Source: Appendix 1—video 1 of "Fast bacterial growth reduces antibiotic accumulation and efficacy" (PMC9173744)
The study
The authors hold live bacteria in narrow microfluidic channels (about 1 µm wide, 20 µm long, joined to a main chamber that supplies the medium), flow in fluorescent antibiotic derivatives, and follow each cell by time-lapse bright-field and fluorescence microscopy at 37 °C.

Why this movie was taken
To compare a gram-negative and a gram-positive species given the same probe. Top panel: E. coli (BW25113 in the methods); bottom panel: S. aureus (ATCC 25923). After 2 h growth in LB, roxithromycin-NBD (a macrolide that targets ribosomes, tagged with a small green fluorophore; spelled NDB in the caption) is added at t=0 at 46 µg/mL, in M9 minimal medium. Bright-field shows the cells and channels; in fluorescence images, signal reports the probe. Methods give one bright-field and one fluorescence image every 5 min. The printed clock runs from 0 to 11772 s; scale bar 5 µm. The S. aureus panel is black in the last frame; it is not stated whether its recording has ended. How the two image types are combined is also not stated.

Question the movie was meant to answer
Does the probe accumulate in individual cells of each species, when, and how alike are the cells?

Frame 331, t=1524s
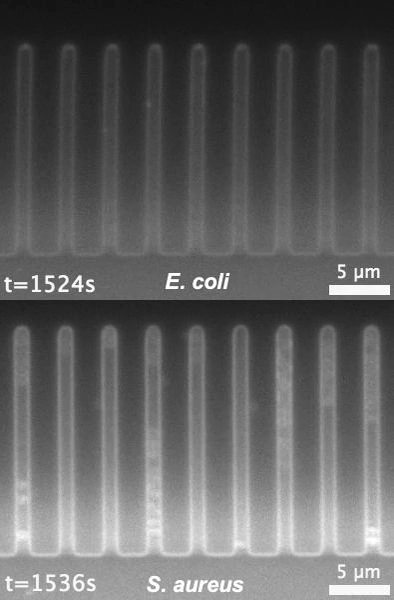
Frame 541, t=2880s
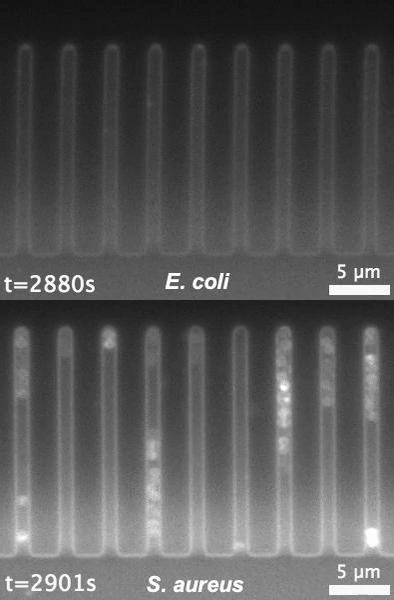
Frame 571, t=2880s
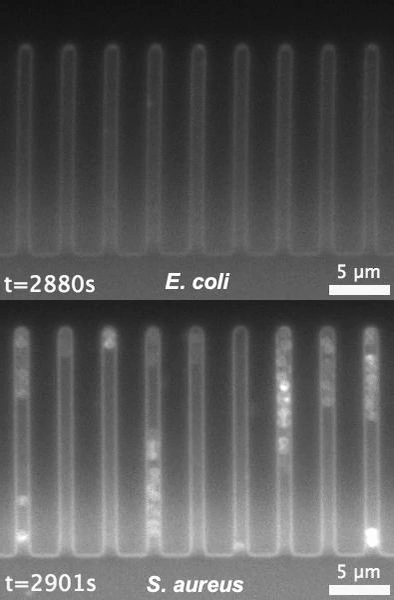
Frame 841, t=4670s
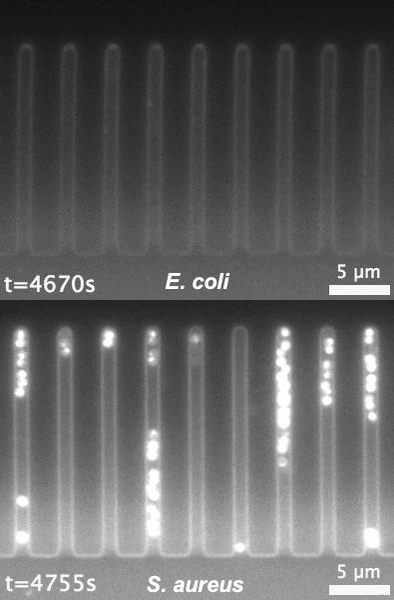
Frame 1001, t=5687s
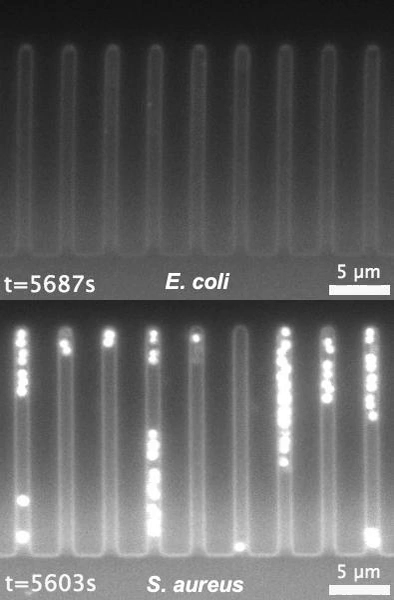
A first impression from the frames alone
The first-stage S. aureus signal fills the channel width with square ends, unlike the round cocci seen later. Frames: from about 1026 to 2400 s the excess appears as continuous, nearly rectangular pale stretches with straight ends, and a thin brighter line crosses the channel at the mouth-side end of the eighth file. Steeply loading cells later appear as separate round sources. In the fifth channel a square patch remains at 5603 s where bright-field shows two round cocci. Inference: the first stage may include probe in the wall, in surface polymer, or in medium held between cocci, so the two stages may be different compartments rather than early and late cytosolic uptake. That would fit a first stage nearly simultaneous in all files and a second that is cell by cell. Blur of cocci that nearly fill a 1 µm channel is the main alternative.

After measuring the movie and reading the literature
Square early glow comes from channel outline, blur
Early in drug loading the round Staphylococcus cells look like square blocks of light filling their channel, but in all eight cell files checked this fits a glowing channel outline plus dim, blurred, touching cells, so the shape gives no sign that the drug starts out in a different place.

What cannot be settled comes first: no washout or membrane dye exists here, and the only other movie reuses this roxithromycin recording. Where in the cell the early probe sits is untested.

Staphylococcus cells in narrow channels take up a fluorescent macrolide in two steps: a dim early signal, then bright loading cell by cell. The first reader saw that the dim step looks like rectangles filling the channel, and asked whether the drug first sits in the wall, in polymer or in trapped medium.

The rectangular look is on screen, but it belongs to the scene. Empty channels already have two glowing edges and a darker lumen. Dim cells raise the lumen to edge brightness, and the channel outline supplies straight sides. Subtracting an empty channel, as the authors did, leaves a strip 9.0-11.6 px wide in 8 of 8 files, against 17.8 px for the channel; when cells are loading it is 9.3-11.0 px. The share of excess at the channel edge changes by at most 0.05 in 8 of 8. The very first holds are narrower still in 8 of 8, so width is not strictly constant, but the change is opposite to channel filling.

Blurred spheres beat a rectangle in 3 of 3 files fitted. Test images with injected spheres score alike; injected rectangles do not. Adding modelled spheres to a real empty channel recreates the blocks clearly in two files and mostly in channel 8, where more banding remains than observed. Scaled later images of two files do so too. Channels 7 and 8 were not in the rectangle test. The channel 5 patch covers two cocci that had not yet loaded steeply.

The two-step timing is genuine: 8 of 8 files rise together, then diverge. The source paper already plots this for 195 cells, and its inset shows similar pale stretches; the passages I read do not discuss two compartments.

Envelope or interior remains open. Shell and sphere fits disagree between channels, and a true wall label, vancomycin, loses its rings to the eye when dimmed. The nearest opened paper, with the same probe, found it mainly in intracellular fluid and hard to wash out, with near-simultaneous onset, but not specifically during this plateau.

Conclusion: the square shape is an imaging effect (about 93%, my judgement). It is no evidence for a separate first compartment, which is not excluded. A membrane dye or a washout during the plateau would decide.

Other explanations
1. Probe in the wall or envelope in stage one. For: with radius and blur fixed, channel 8 slightly favours shells (rms 3.39 v 3.48), channel 2 neither (2.08 v 2.09), channel 5 spheres (2.29 v 2.46): 1 of 3 clearly for spheres, so undecided. Against, weakly: free shell fits shrink to filled discs of radius 4.8-5.2 px in the three early fits, and early excess in most files is narrower than the vancomycin wall label (10.8-11.8 px), though channel 7 is not (10.9-11.6) and the subtraction differs. Published fractionation puts the probe mainly inside, but not at these minutes. About 0.12.
2. Medium or surface polymer filling the gaps. Against: a filled rectangle loses in 3 of 3 files and open stretches carry no excess. A thin polymer between touching cocci is not strictly excluded. About 0.03.
3. Extra probe on the channel wall beside cells. Against: edge share does not fall as cells load, 8 of 8 files. About 0.02.
4. Repeated frames or display changes creating the excess. Frames are held and contrast shifts in some, but empty stretches stay near zero. Rejected for its existence.

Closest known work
PMC8341779 (opened): roxithromycin-NBD and the same kind of microfluidic assay in S. aureus MSSA476. Same: near-simultaneous start in all cells, then varied speed and extent. Also: washing does not remove much probe, fluorophore-alkyne controls wash off, 87-89% of S. aureus ATCC 25923 cell signal is in intracellular fluid, and confocal with a membrane dye shows the DMACA sister probe inside. Differs: localisation is not time-resolved within the early plateau, and image shape is not discussed.
PMC9173744 (source, opened): same recording; two-step curves plotted.
PMC10102067 (not opened; found): fluorescent vancomycin probes, background only.
Left as new: only the explanation of the square look as an imaging effect.

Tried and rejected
Single late coccus as a size and blur standard: saturated at 255. Vancomycin shell calibration: the crop held a chain, rms above 31, unusable. Scaled vancomycin composite: it too loses its rings to the eye on the empty channel, so the eye cannot tell wall from interior at this level. Sphere-versus-shell fits: mixed by channel; the 24 of 24 injection score used idealised cells at near-known positions, so it licenses no verdict. My first comparison used hold 633 as 'late', although channels 2 and 5 had scarcely loaded; a check extends it to all 8 files and several holds. Holds after about 693 are clipped in most files and were not used for widths.

